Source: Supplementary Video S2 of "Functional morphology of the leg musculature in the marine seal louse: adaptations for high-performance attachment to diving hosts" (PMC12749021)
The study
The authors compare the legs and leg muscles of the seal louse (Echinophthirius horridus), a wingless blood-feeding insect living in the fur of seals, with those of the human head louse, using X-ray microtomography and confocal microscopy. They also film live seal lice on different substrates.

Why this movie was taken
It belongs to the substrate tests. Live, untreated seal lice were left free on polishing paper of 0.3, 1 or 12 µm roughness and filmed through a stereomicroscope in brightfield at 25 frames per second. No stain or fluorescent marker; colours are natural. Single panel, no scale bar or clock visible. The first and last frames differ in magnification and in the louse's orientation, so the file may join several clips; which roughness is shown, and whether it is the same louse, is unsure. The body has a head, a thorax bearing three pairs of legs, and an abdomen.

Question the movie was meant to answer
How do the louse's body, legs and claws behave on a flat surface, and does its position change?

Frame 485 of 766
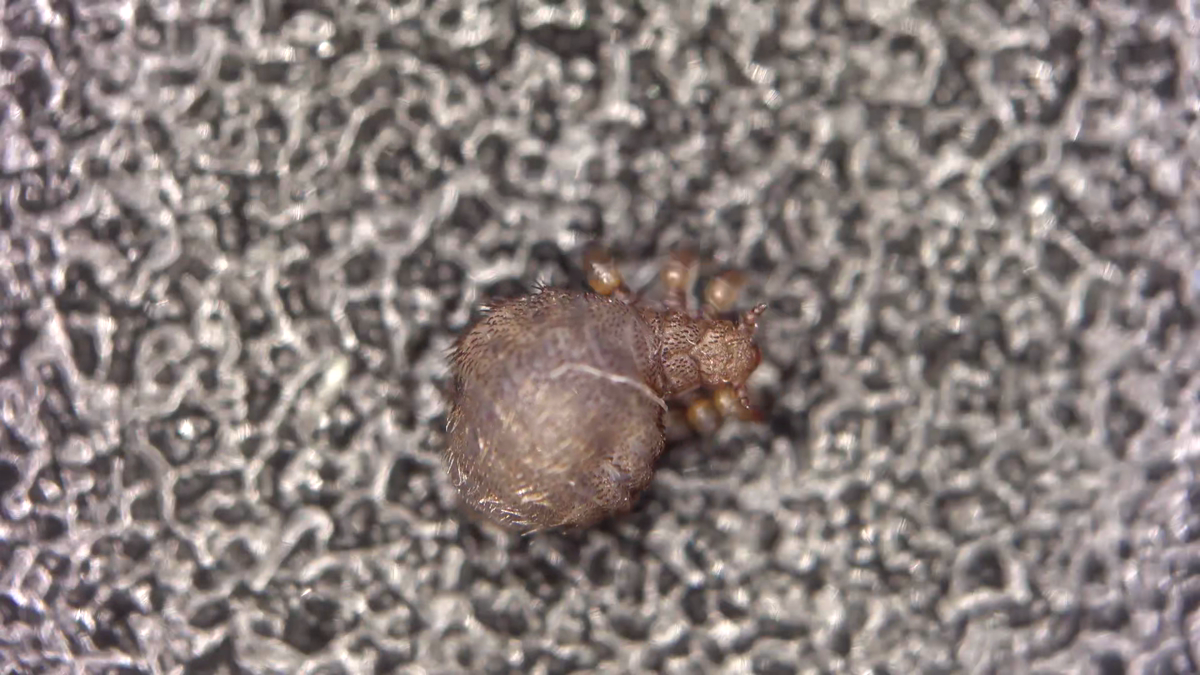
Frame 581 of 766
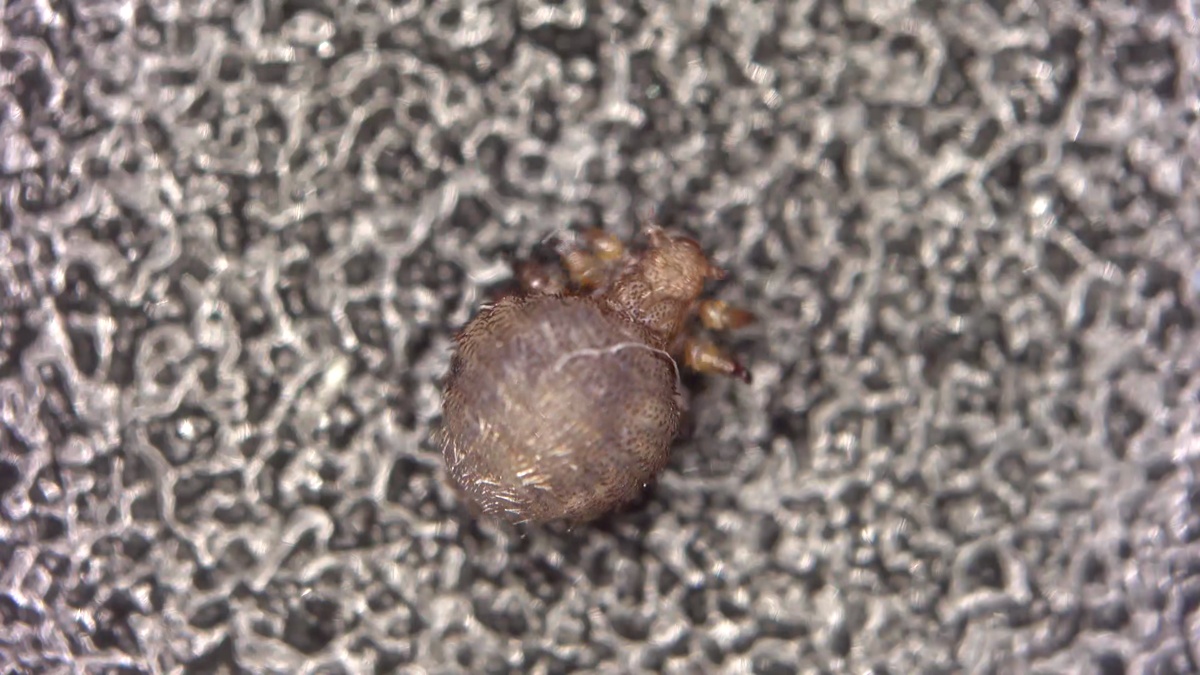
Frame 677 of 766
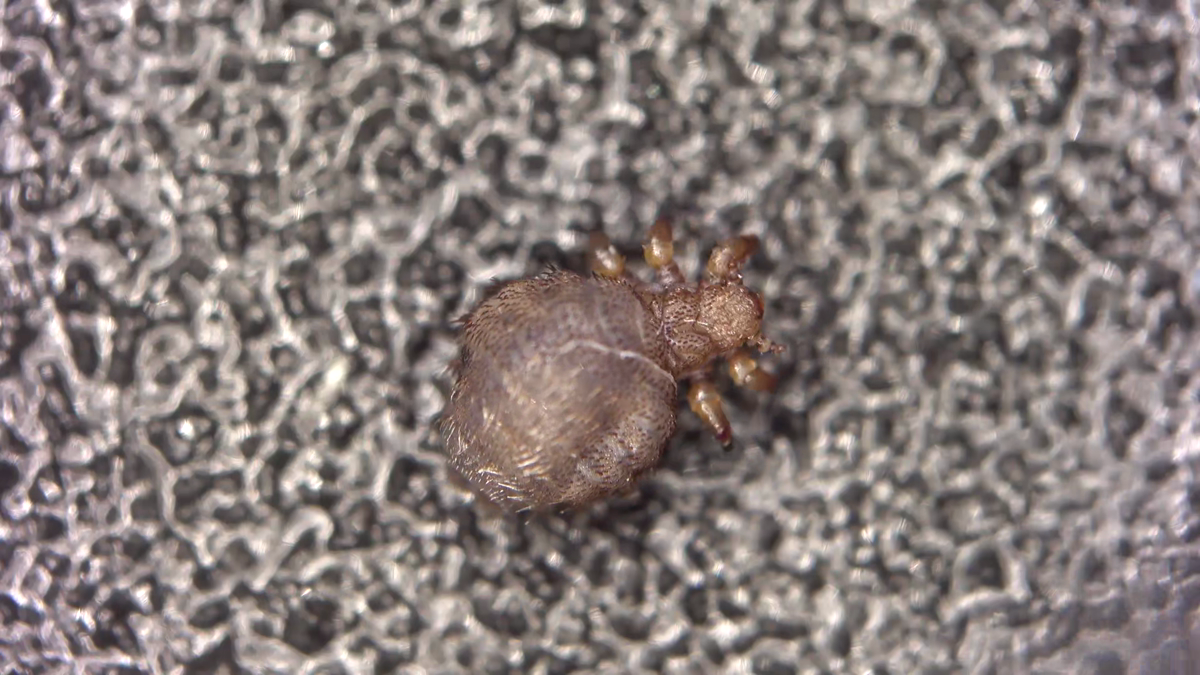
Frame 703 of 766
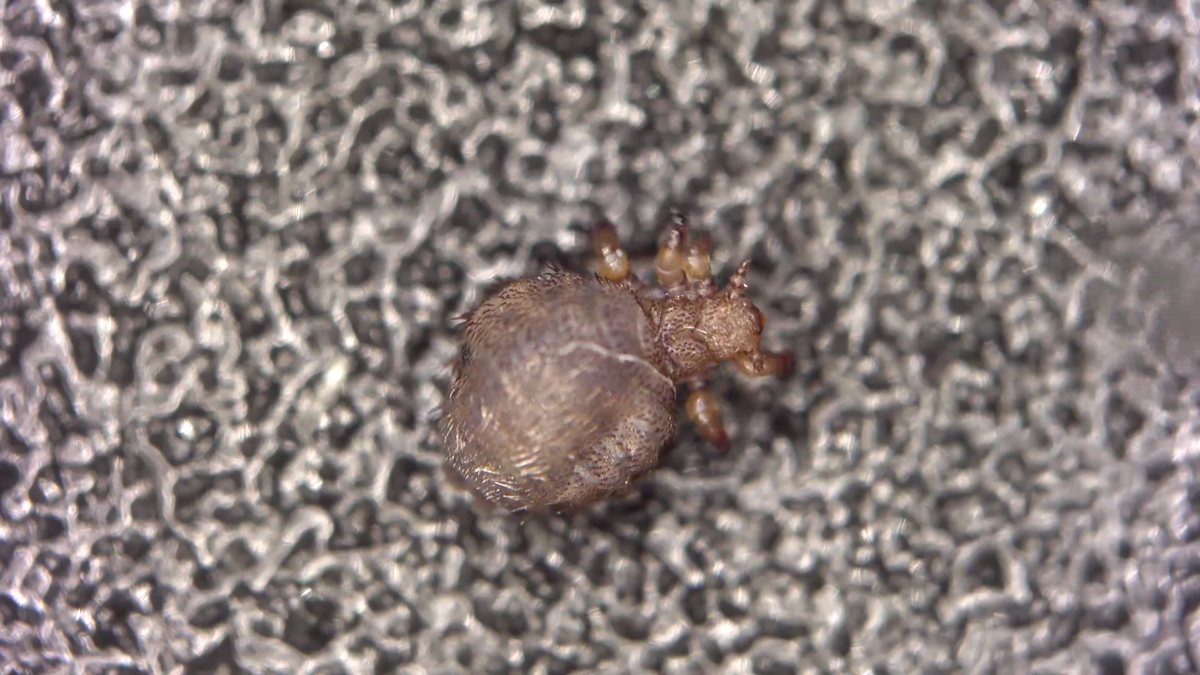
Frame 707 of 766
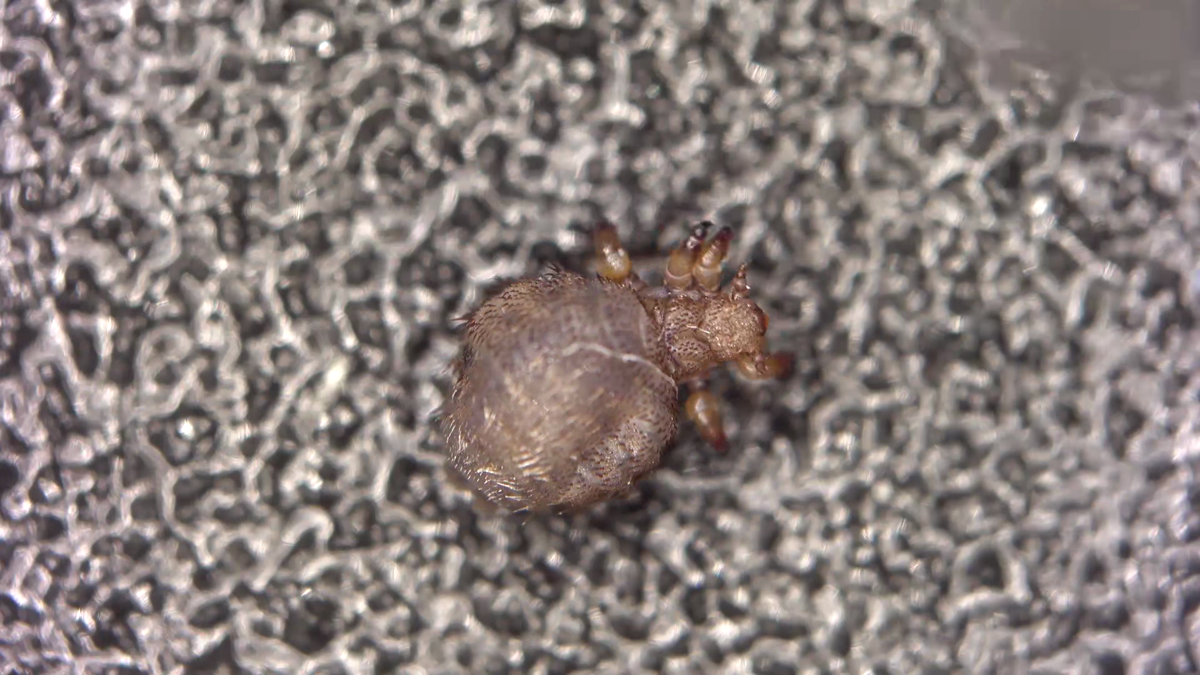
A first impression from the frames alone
Many claws are in focus with the back of the thorax while the paper is blurred, so they may be held above the paper. Seen: in frames 393, 415, 503, 590, 612, 634, 655 and 699, one or more dark claws are about as sharp as the dorsal cuticle of the head and thorax, while the nearby paper is soft. In frames 485, 581 and 765, some leg tips on the left are blurred while the thorax stays sharp. In the opening frames the paper is sharper than the louse, so depth of field appears shallower than the body is tall. Inference: sharp claws are probably raised toward back height, so much of the stepping may be reaching in air rather than slipping on the surface. Legs built to reach round hairs may not press down on a plane. This would also weaken the idea that the extended right middle leg acts as a pivot whenever its claw is sharp. Focus gives a possible handle on claw contact, which the notes left unresolved.

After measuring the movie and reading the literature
Seal louse claws sometimes raised above paper
In one film of one seal louse on rough paper, several claws are at times as sharply focused as its back while the paper around them is blurred, so they are probably lifted, but the film cannot show which claws touch or what moves the body.

A seal louse closes each hooked claw around a hair. On paper there is nothing to close on; the source paper says lice 'groped blindly' and could not grip. The first reader asked whether the claws are even down.

The tests that would settle this come first, because they are missing or went against the idea. No side view or calibrated focus series exists. The prediction that the body moves only when claws blur failed: the right middle claw was sharp in 12 of 27 fast-moving frames and 24 of 53 slow ones, and correlations were null. When the operator first refocused from paper to louse, the claw did not switch cleanly: at frame 75 claw and paper were sharp together.

The visible pattern is nevertheless real. In twelve chosen frames, 13 of 28 claw tips, in 8 frames, were sharper than 98% of paper patches, and this survived moving the sampling spot. All 13 lay in the eight frames the reader named as sharp; ten were clear and three borderline, and five other tips in those frames were soft. None of ten tips in four comparison frames passed. Adding blur to sharp claws raised the score as it should. Sampled paper beside the louse was always softer than the ten clear claws, although rare patches farther away were as sharp. In frames 97-121, all four sampled frames again show the right middle claw sharper than nearby paper.

Across the second half, the right middle leg scored sharp in 68 of 143 frames where it was found, but in only four bouts, mostly one long one; left legs in 42 of 134, in nine bouts. This is one louse, and the bouts, not frames, are the independent events.

So some claws are probably lifted at times; I put this at 75%. Elevation is inferred, and its size unknown. The claws are hooked, so a hidden tip can hang below its visible back. A soft claw may be low, too high or moving, so focus cannot prove contact. Whether the lifted strokes are searching or long swing phases is untested; that the right middle claw stayed sharp in 31 of 33 sampled frames between 595 and 660 favours more than a quick swing. In the one turn examined, that leg's tip moved with the body, so it was not a fixed pivot then.

Insects without a foothold are known to search, and the source paper already reports groping here and air-stepping on hair. What is left is a small refinement. The surface label also needs settling: 125 µm in the supplement, at most 12 µm in Methods.

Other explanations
1. Claws touch high grains near the focal plane. For: coarse relief; rare distant paper patches are as sharp as claws; claw and paper both sharp at frame 75. Against: no sampled patch beside the louse was below 1.41; 97-121 claws beat all nearby paper patches. About 12%.
2. The visible claw back is raised but the hooked tip hangs to the paper. For: strongly hooked claw. Against: extended dark tips look sharp to the end in 591, 613, 635, 655. About 15% as the general account.
3. Motion blur or compression makes the contrast. For: weak link of score with tip speed (rho -0.21), ghosted claws in 585-599. Against: of 24 slow cases 15 sharp and 7 soft. About 5% as the whole.
4. Cuticle scores sharper than paper at equal defocus. For: different texture and contrast. Against: 15 of 28 tips do not pass the paper cut; added blur is detected. About 5%.
5. Raised claws are ordinary swing phases of slipping steps. For: the body does shift and turn. Against: right middle claw sharp in 31 of 33 frames sampled over 595-660, long for a swing. About 40% as the functional name; compatible with raised claws.

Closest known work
Nearest: PMC12749021 (source, opened). Same film; already reports blind groping, failed grip, and air-stepping free legs on hair. Left as new: only the focus evidence that some groping claws on paper are raised towards back height, in one louse.
PMC8860975 (opened, passages): insects lacking a foothold make short searching steps; other animals and a robot model.
PMC6305554 (opened, passages): stick insects search rhythmically beyond a walkway edge; there the ground is absent.
PMC10770372 (opened, passages): same species, claw clamping and force on fur; no flat-surface posture in passages returned.
PMC12134155 (opened, passages): same species clinging to wire.
PMC8778168 (opened, passages): seal-louse review; nothing relevant in the passage returned.
PMC5704076 (abstract opening only): cyclic front-leg search movements.
PMC6082075 (abstract opening only): head lice walk on shaved forearm.

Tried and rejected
Against the reading: movement did not depend on claw blur; at frame 75 claw and paper are both sharp; distant paper patches can equal the sharp claws; five tips in 'sharp' frames are soft and three are borderline; right middle leg was sharp in only 3 of 37 frames of 690-765 and 8 of 19 of 545-590.
Methods that failed: first colour mask; first leg script, no output; leg masks merge with trunk or catch bristles and antennae; trunk heading jumpy; patch tracker drifts and under-reads turns; optical flow found no clearly planted claw. Height could not be calibrated (zoom, aperture and scale unknown).
Corrected from my first draft: paper was said never to reach claw sharpness; that holds only for the sampled patches beside the louse.

